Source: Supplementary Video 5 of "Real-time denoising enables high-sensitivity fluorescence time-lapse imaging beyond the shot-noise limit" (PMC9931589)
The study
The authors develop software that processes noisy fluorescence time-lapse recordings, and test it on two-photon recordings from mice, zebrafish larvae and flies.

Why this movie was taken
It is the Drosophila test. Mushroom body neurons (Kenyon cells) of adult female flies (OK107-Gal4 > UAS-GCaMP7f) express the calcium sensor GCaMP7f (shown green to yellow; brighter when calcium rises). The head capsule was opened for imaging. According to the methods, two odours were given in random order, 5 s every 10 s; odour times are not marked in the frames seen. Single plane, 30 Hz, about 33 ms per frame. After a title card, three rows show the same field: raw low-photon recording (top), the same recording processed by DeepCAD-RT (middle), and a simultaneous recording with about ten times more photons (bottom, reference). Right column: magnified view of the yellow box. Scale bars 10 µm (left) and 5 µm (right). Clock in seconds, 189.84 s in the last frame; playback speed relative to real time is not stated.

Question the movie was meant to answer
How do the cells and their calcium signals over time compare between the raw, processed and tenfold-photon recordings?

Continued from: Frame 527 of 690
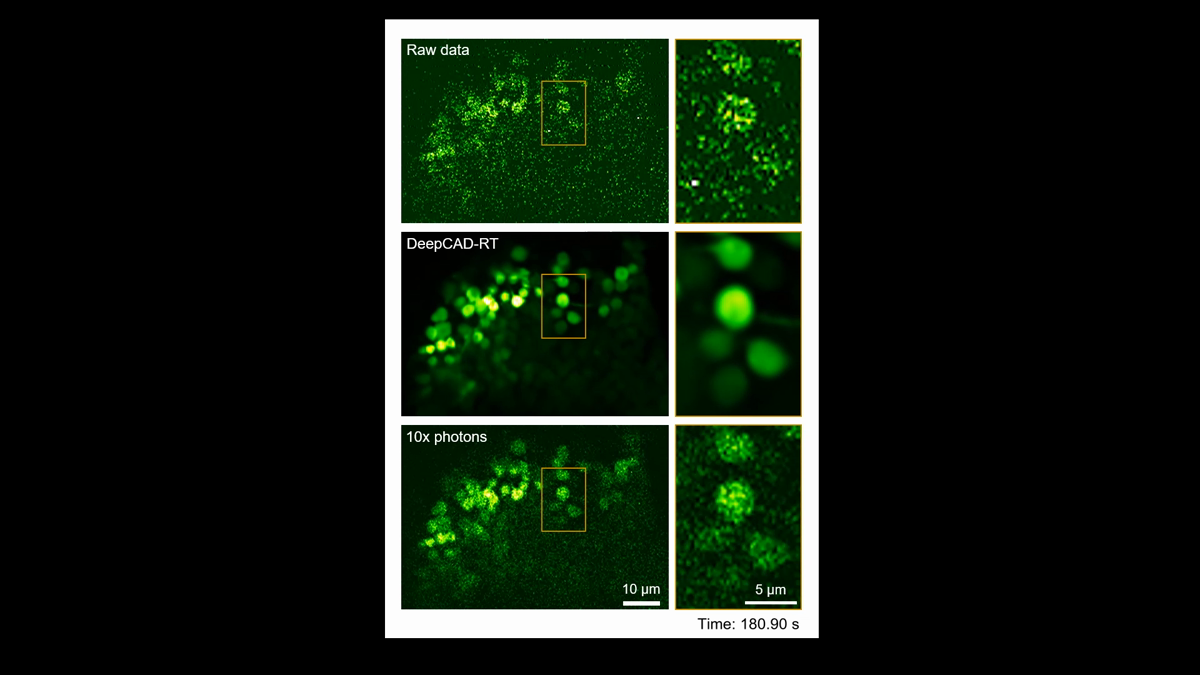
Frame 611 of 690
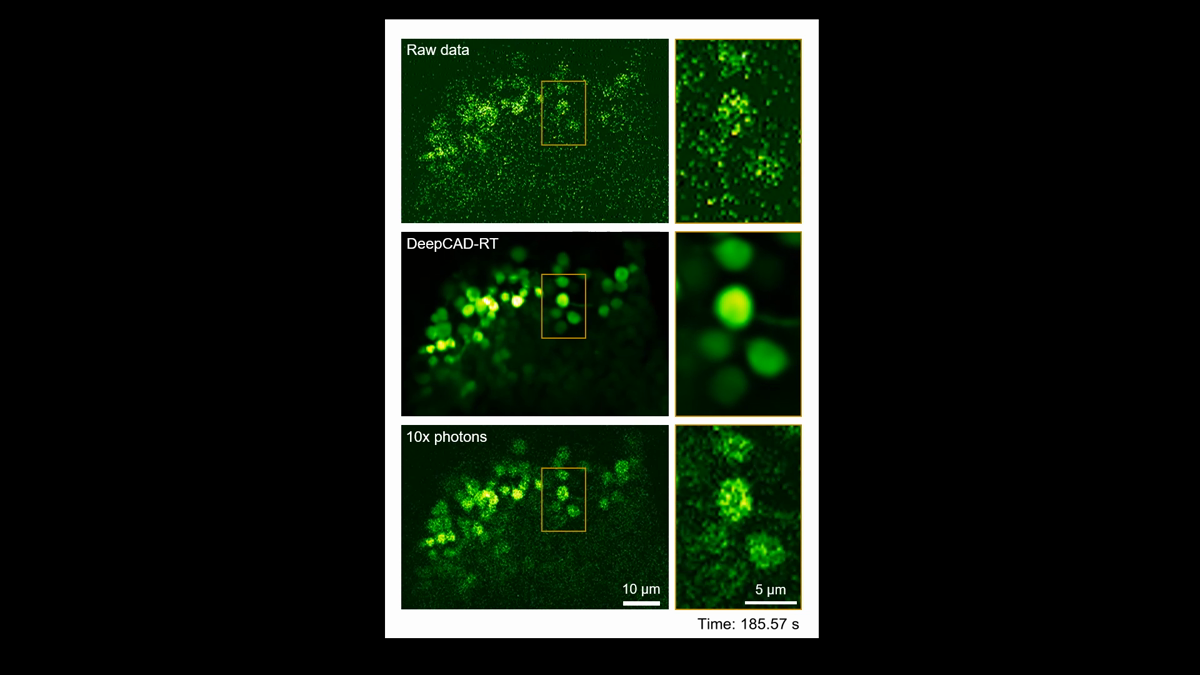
The Kenyon cells recover from the disturbance at 180.9 s and show another at about 182.8 s, again for roughly 0.7 s: outer somata brighten by about a quarter, inner ones dim by about a sixth, and all return. The central soma in the box follows both, dimming and recovering with its neighbours, so its dip was real but shared, as brain movement through the focal plane would produce. These disturbances come at irregular intervals, which argues against odour pulses on a fixed 10 s schedule driving them.

The two bodies that turned on stay bright from 180.90 to 185.57 s, with only slight easing of the outer one, so calcium remains raised in both. The other somata keep their ranking after 28.8 s in view, nearly three nominal odour cycles, so their stable differences more likely reflect sensor content, focus or baseline calcium than odour identity.

The thread beside the central soma is unchanged in the averaged reference, giving no sign of neurite activity. The isolated raw spot was gone within about 0.2 s, which fits a detection spike.

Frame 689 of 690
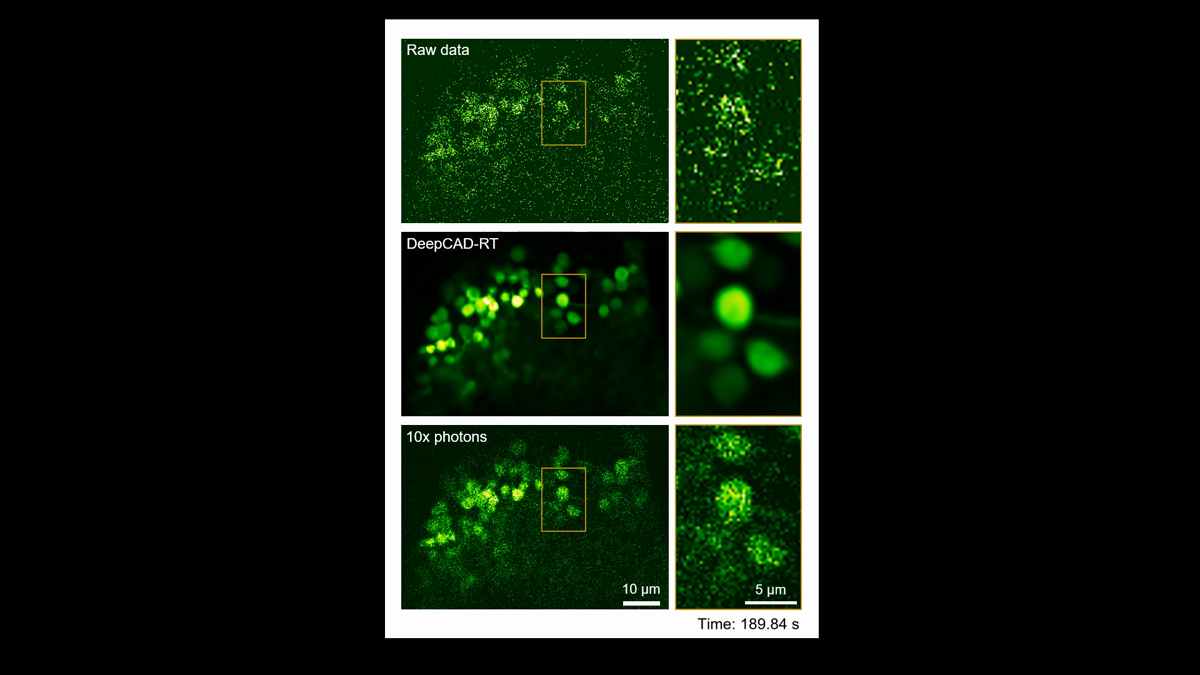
The Kenyon cells end the movie with two more active bodies than they began with. From 185.57 to 189.84 s both still carry raised calcium, about 19 and 23 s after their half-rises, while the other somata keep nearly the same brightness ranking. The 33.1 s in view cover just over three nominal odour cycles, so neither simply follows each pulse; a prolonged response, steady firing or a failing cell remains possible.

The strongest brief disturbance occurs at about 187.2 s, lasting about 0.8 s: outer somata brighten by roughly a third while inner ones dim by nearly a fifth, and all recover. As before, movement through the focal plane explains this better than calcium.

The raw speckle in the lower-right soma of the box gathers and scatters faster than the other views change, again fitting chance photons. DeepCAD-RT draws that soma tapered at the end, but single reference frames do not confirm a neurite there.

For these cells, denoising recovers the somata, the neurite beside the central one and the relative brightness that the reference shows. It also follows changes lasting about a second or more, placing the sustained rises and brief disturbances close to their reference times. Calcium signals much shorter than this remain untested.

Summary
Kenyon cells turn odour input into a sparse code. From other work, each usually spikes only when several projection-neuron inputs to its dendritic claws coincide, and APL inhibition keeps the active set small (PMC8741211). Spiking admits calcium, which brightens GCaMP7f, so an odour should raise a few scattered somata and leave neighbours quiet.

After the title card (frames 21-91), the movie shows an arc of somata about 4 µm across, probably part of the cell-body rind around the calyx, from 156.73 to 189.84 s. Shared brightening until about 157.57 s is the video fade-in. Most somata then keep their brightness and ranking without bleaching, but two bodies turn on and stay on. One, on the inner side of the left-hand group, climbs from about 165 to 168.2 s; the other, on the outer side of the arc, rises from about 169.8 to 171.3 s. Both brighten several-fold above their background and remain bright to the end. Separately, brief disturbances of 0.6-0.8 s, strongest near 159.4, 175.3, 180.9, 182.8 and 187.2 s, brighten outer somata while dimming inner ones, as tissue movement through the focal plane would.

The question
The movie answers much of this. For the cells, raw frames show speckle clusters, while DeepCAD-RT draws distinct somata in the places and brightness order of the tenfold-photon reference (157.23, 166.87 and 189.84 s; frames 101, 275 and 689). The two dimmest boxed cells and the thin process beside the central soma are faint in single reference frames, but appear clearly when the reference is averaged, so they are real.

For signals over time, raw speckle fluctuates by chance (frames 103-107), while DeepCAD-RT stays steady. It nevertheless follows real change: the half-rise of the outer body falls at 170.6 s in all three recordings, that of the inner body agrees with the reference to about 0.3 s, and the brief disturbances coincide. Their sizes on the display scale differ somewhat, partly because the background levels differ. Signals well under half a second remain untested.

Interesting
1. Two bodies raise calcium for about 19 s or more among quiet neighbours, almost 4 s apart. This could be prolonged odour activity, which other work finds in Kenyon cell somata for more than 20 s after an odour (PMC5960692), spontaneous firing, or a cell losing calcium control. I am confident in the rises, not their cause. Odour timestamps, repeated trials and later recovery would separate these.

2. Outer and inner somata change briefly in opposite directions, with almost no sideways shift. Axial movement or tilt is likeliest; coordinated excitation and inhibition is a weaker alternative. A calcium-insensitive red marker or fast volumetric imaging would decide.

3. Neighbouring somata differ persistently in brightness. Driver strength, Kenyon cell subtype or age, resting calcium or focus could be responsible. In the averaged reference a few somata also have darker centres, possibly sensor-poor nuclei, though most look filled. A red protein driven by the same Gal4, subtype and nuclear markers and a z-stack would test these.

